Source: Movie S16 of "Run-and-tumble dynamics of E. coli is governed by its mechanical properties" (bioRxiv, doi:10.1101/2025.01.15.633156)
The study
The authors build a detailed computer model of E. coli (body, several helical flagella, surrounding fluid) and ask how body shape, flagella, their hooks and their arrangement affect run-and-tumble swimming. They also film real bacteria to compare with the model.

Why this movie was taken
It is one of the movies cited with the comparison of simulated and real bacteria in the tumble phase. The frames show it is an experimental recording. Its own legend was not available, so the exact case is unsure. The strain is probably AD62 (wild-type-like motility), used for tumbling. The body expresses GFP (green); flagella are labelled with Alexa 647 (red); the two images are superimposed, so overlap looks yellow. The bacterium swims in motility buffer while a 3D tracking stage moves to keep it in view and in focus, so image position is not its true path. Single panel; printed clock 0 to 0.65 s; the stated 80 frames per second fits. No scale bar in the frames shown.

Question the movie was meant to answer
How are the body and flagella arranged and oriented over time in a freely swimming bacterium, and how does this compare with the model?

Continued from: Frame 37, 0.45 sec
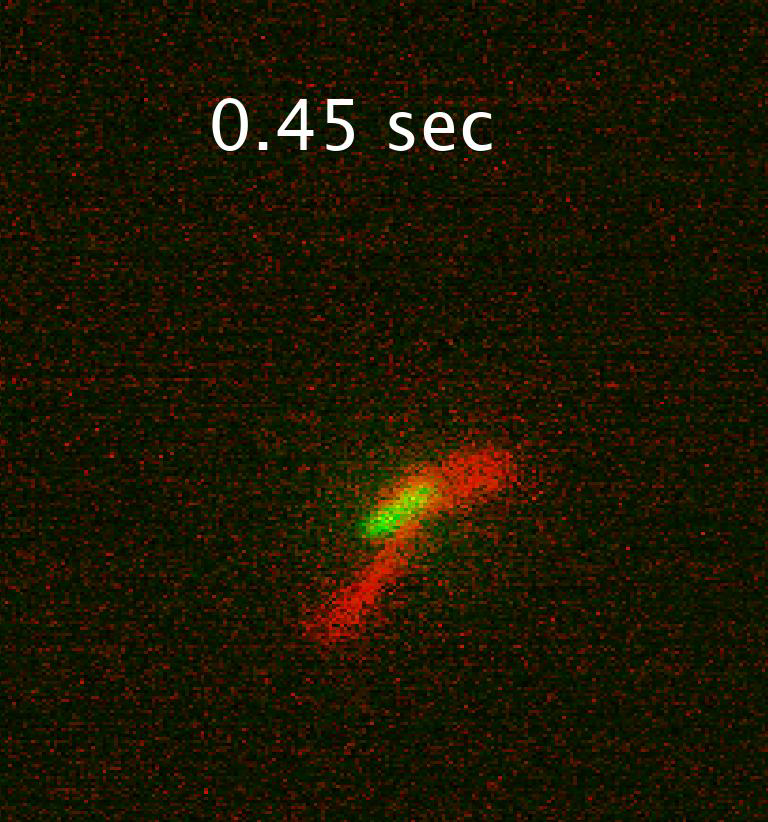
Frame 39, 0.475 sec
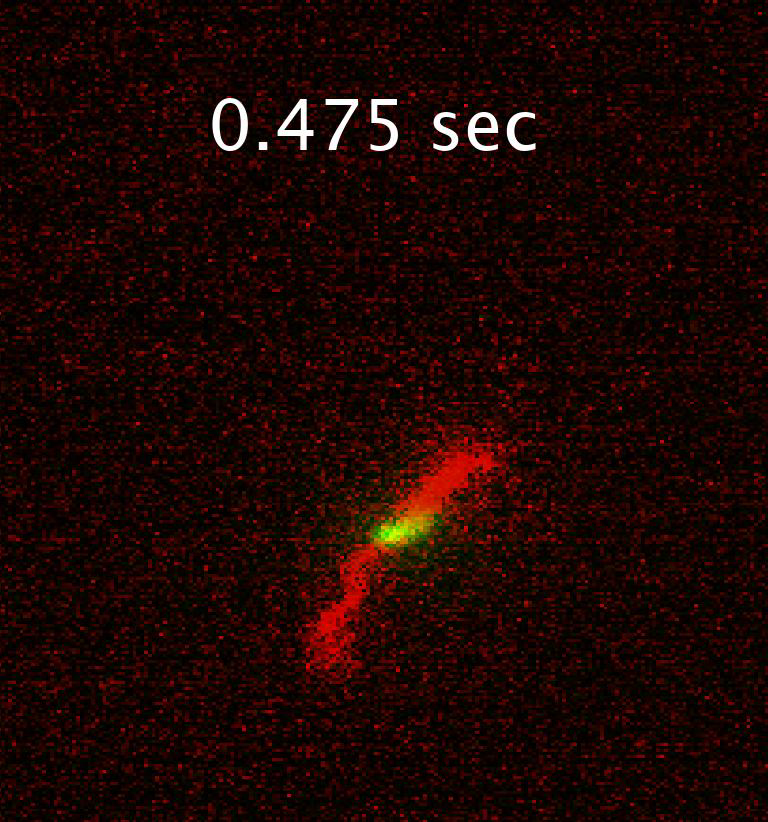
The cell is still tumbling in its two-ended arrangement, and its flagella now look almost evenly split between the poles. The forward group persists through both new frames, lying along one flank at 0.4625 s, then lengthening into a stout projection at least as bright as the trailing group by 0.475 s. Persistence favours real filament redistribution, probably with more than one motor reversed. Its short, wide shape at 0.45 s was therefore more likely tilt or blur than a change in helical form.

The trailing group thins and becomes wavy by 0.475 s, the first hint here of helical shape. Fewer filaments, or slower rotation blurring less within a frame, could expose those waves; sharper focus or changed scaling could too, and handedness is unresolved.

The trailing axis steepens by roughly 15° and holds for two frames, while the bend between groups widens to about 35–40°, then partly closes. The GFP body swings shallower and looks shorter, probably tilting. This may be reorientation starting, but wobble could still reverse it.

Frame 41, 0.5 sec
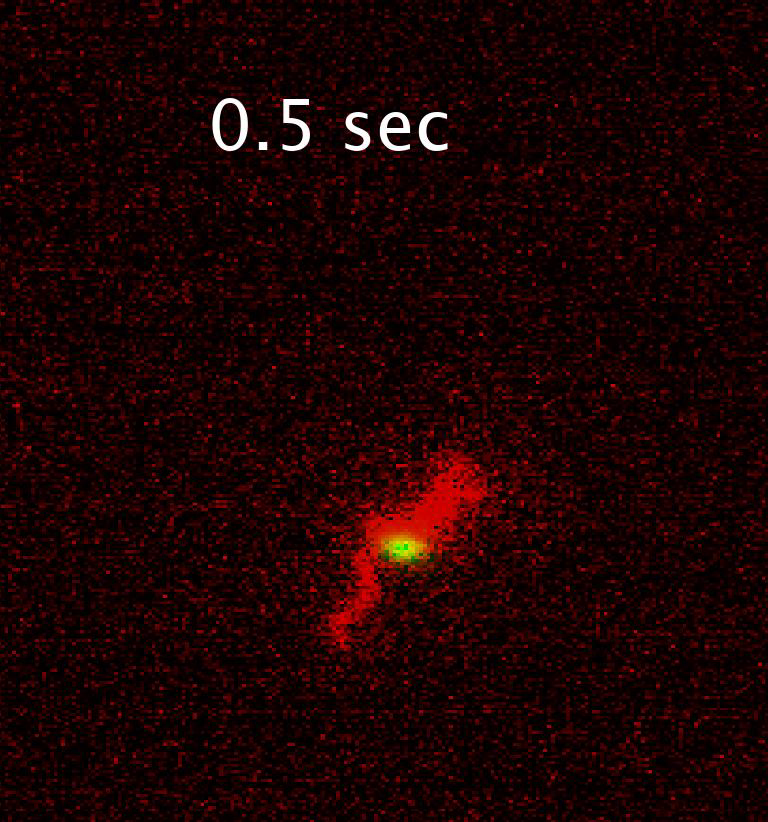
The cell is still tumbling, and its body is now turning in depth while its trailing flagella fade from view. The GFP body shrinks to a nearly round spot at 0.4875 s and stays short at 0.5 s, so it has probably pitched until it is seen almost end-on. This is its strongest foreshortening so far, and its short projected axis keeps turning in the direction it has taken since 0.45 s. Wobble could still undo this, and an almost end-on view cannot tell whether the body tips back or goes through with its poles exchanged.

The forward Alexa 647 group stays thick and straight at 0.4875 s and is broad by 0.5 s, but its total signal hardly changes. The trailing group thins, shortens and loses about a third of its signal. The flagella therefore look mostly forward because the trailing group weakens; tilt out of focus explains this at least as well as filaments moving forward. By 0.5 s label runs along one flank, joining the two groups, with the body displaced to the side, as filaments rooted along a pitching body could produce.

The trailing group's waves persist for a third frame and sharpen into a zigzag, so they are probably real helical shape in one or a few filaments. Slow rotation would help them show, but helical form and handedness remain unresolved.

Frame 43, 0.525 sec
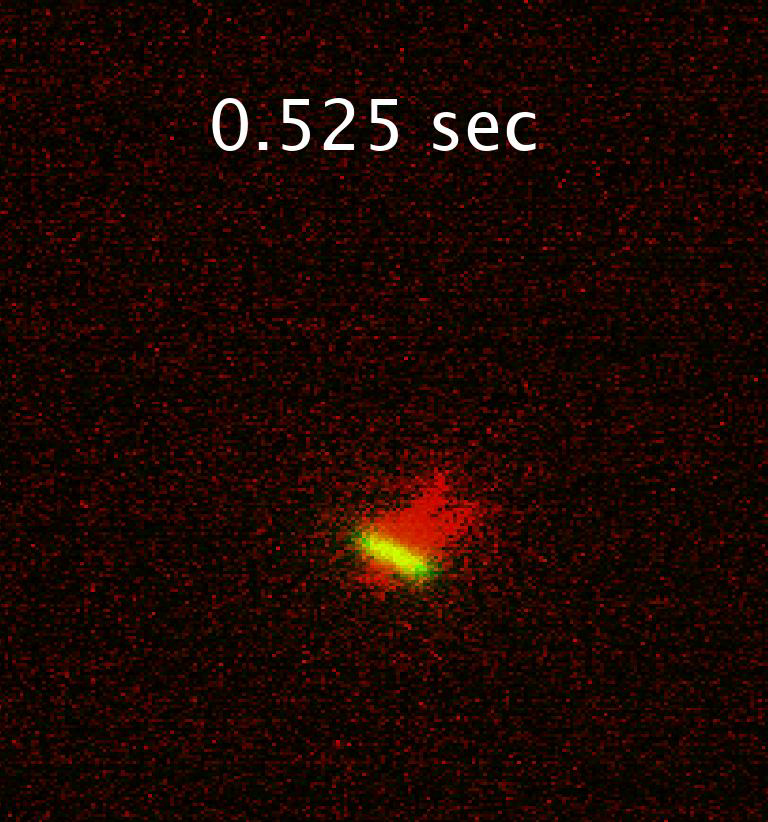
The cell's tumble reaches its clearest reorientation so far: the body now lies across its flagella, and most of the filaments fan out from one flank. The GFP body lengthens at 0.5125 s and again at 0.525 s, as its projected axis turns by about 6° and then 15°. It continues the one-way turn that began near 0.45 s, and is probably swinging back into the image plane after its almost end-on view. It now lies roughly 75–90° from the forward group's axis. Its two ends carry similar label, so I cannot tell whether the poles were exchanged in depth. Forces from filaments no longer sharing an axis could turn it this way, though two frames do not make a lasting direction.

The forward Alexa 647 group broadens into a wedge with a forked end over both frames, suggesting at least two filaments or sub-bundles splaying apart. The trailing zigzag shortens, then shrinks to a small patch on the opposite flank. Its filaments may have swept across the body or tilted out of focus; changed display scaling may also hide faint ones. "Forward" and "trailing" now describe the old run axis better than the body's poles.

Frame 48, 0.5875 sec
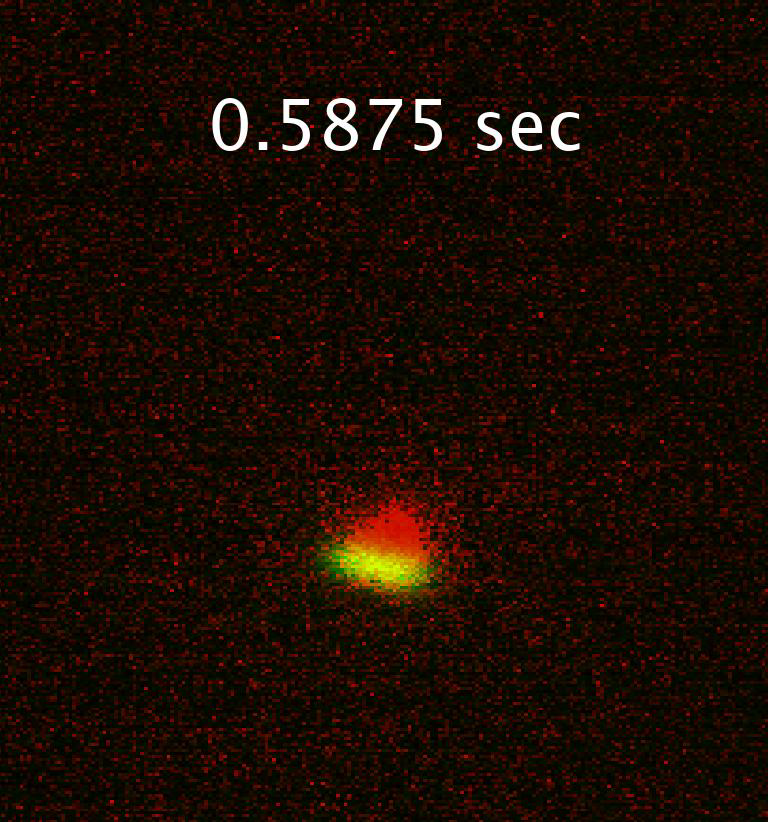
The cell's body now turns almost end for end in projection, far beyond its earlier back-and-forth wobble. The one-way turn that had been slow since 0.45 s speeds up: the GFP axis sweeps about 165° over 0.0625 s, at roughly 25–40° per frame. These steady steps, and the sharp rod shape through most of them, make a real half-turn likely, although one sample per frame does not exclude a faster turn. The body's least-labelled end is distinct only from 0.55 to 0.575 s, when it points away from the filaments, so label alone does not identify a pole throughout. The orientation at 0.525 s was a passing stage of this turn, not a settled heading.

The filaments turn much less, staying on about the same side of the cell. Their forked end disappears by 0.55 s, and the Alexa 647 signal contracts to a short, blurred cap, ending as a stubby wedge. Strong tilt out of the image plane probably foreshortens them; real detachment is not visible.

Two readings fit: unevenly directed filaments may be spinning the body during the tumble, or a partly regathered bundle may point along the viewing axis while the counter-rotating body precesses around it. The average of about 7 Hz is plausible for precession, but rebundling is not yet shown.

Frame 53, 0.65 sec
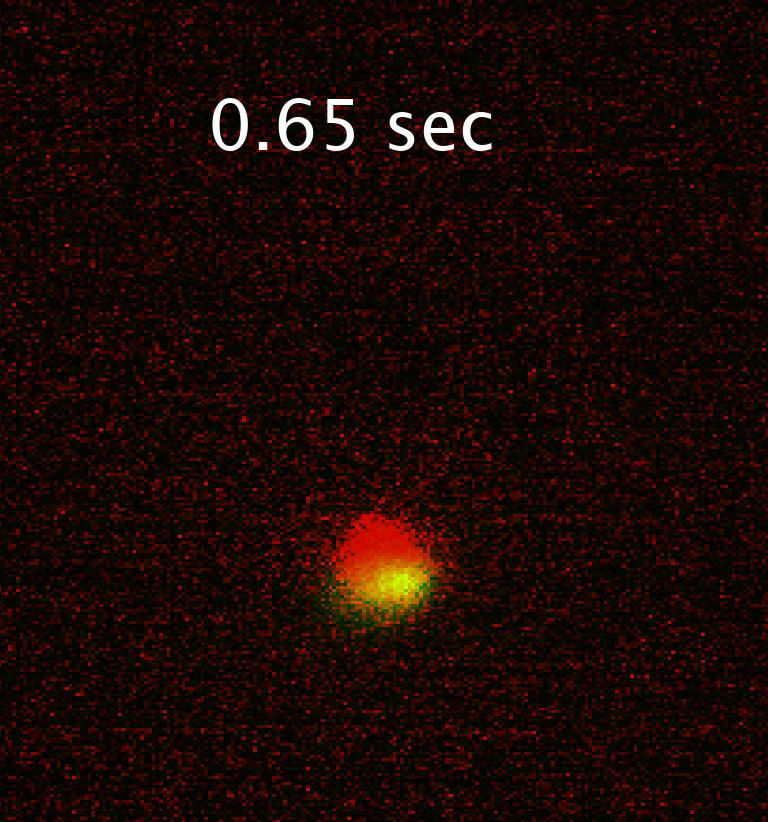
The cell's body keeps turning in the same direction, but by the end of the movie it is tilted and blurred so strongly that its heading is lost. The GFP axis turns by roughly 20–30° per frame to 0.6125 s, and the body becomes a broad, nearly round spot by 0.625 s, probably through tilt and defocus together. It then leans the other way, with one end bright and the other faint, as if pitched through the focal plane. If the sweep carried on through the round stage, the body has made most of a full turn since 0.525 s, still near 7 Hz. The least-labelled end again points away from the filaments at 0.6125–0.625 s, but at the opposite end of the body from the one a steady sweep would carry, so label cannot confirm which pole is which.

Such continued turning, with the Alexa 647 cap staying on roughly one side, favours precession about filaments pointing partly along the viewing axis. The earlier "end for end" turn may therefore not have reversed the cell's heading.

No long bundle reappears, so recovery is not shown. Abnormal flagellar arrangement was first clear about 0.34 s ago. This is long beside the mean tumble of about 0.1 s in other work (PMC8291660), but another filmed cell of this study keeps separate filaments for roughly 0.3 s, so it need not be exceptional; the filaments may also have regathered unseen.

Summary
In other work, *E. coli* motors turning counterclockwise gather the helical filaments into a pushing bundle, and the body counter-rotates. Clockwise reversal, promoted by CheY-P, can pull filaments out through their flexible hooks and cause a tumble. Here the cell held a single trailing bundle from 0 to about 0.29 s, while its GFP body wobbled every few frames. A brief widening of the bundle near 0.21 s did not become a tumble. From about 0.30 s, clearly by 0.3125 s, filament reached past the leading pole, probably because one or more motors had reversed. This two-ended arrangement persisted. Around 0.44–0.45 s the forward group grew to about half of the label outside the body; by 0.5 s the trailing group was thin, wavy and shortening. From about 0.45 s the body's projected axis turned in one direction, first slowly, past an almost end-on view near 0.49 s, then faster after 0.525 s, until blur hid it near 0.625 s. The flagella contracted to a short cap, probably through steep tilt. The movie ends without a recognisable new run.

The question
The movie answers the first half partly. During the run, body and bundle are nearly aligned, with a wobble (0 and 0.2125 s). In the tumble, filaments extend from both ends (0.3375 s), divide almost evenly (0.475 s), and then lie on one side of a strongly turning body (0.525–0.6125 s). The body thus wobbles within a small range before it turns far. Its poles cannot be told apart after the end-on view at 0.4875 s, and tilt then hides the true three-dimensional orientation, so the final heading is unknown (0.65 s). Individual filaments and motor directions are not resolved. No simulation is shown, so agreement with the model cannot be judged, but these angles and their timing could be compared with it.

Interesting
1. Unbundling may be stepwise: the forward group stays faint for about 0.1 s, then nearly doubles its signal between 0.425 and 0.45 s. Motors may reverse one after another, or early departures may destabilise the bundle. The persistence is fairly secure; the second step is less so, because the trailing group loses little at that moment and tilt may contribute. Filaments labelled in different dyes, filmed in two focal planes, would show who leaves when.

2. The thinning trailing group shows waves for three frames (0.475–0.5 s). Fewer filaments, slower rotation or a changed helical form could expose them. That they are helical is likely; the cause is uncertain. Filming at several hundred frames per second would give pitch and rotation rate.

3. Body motion changes from a wobble at or near the sampling limit to a one-way sweep that reaches about 7 Hz. This could be precession about filaments along the viewing axis, or tumbling torque. Confidence is low, since both rates may be undersampled. Faster three-dimensional imaging, combined with the stage track, could separate them.

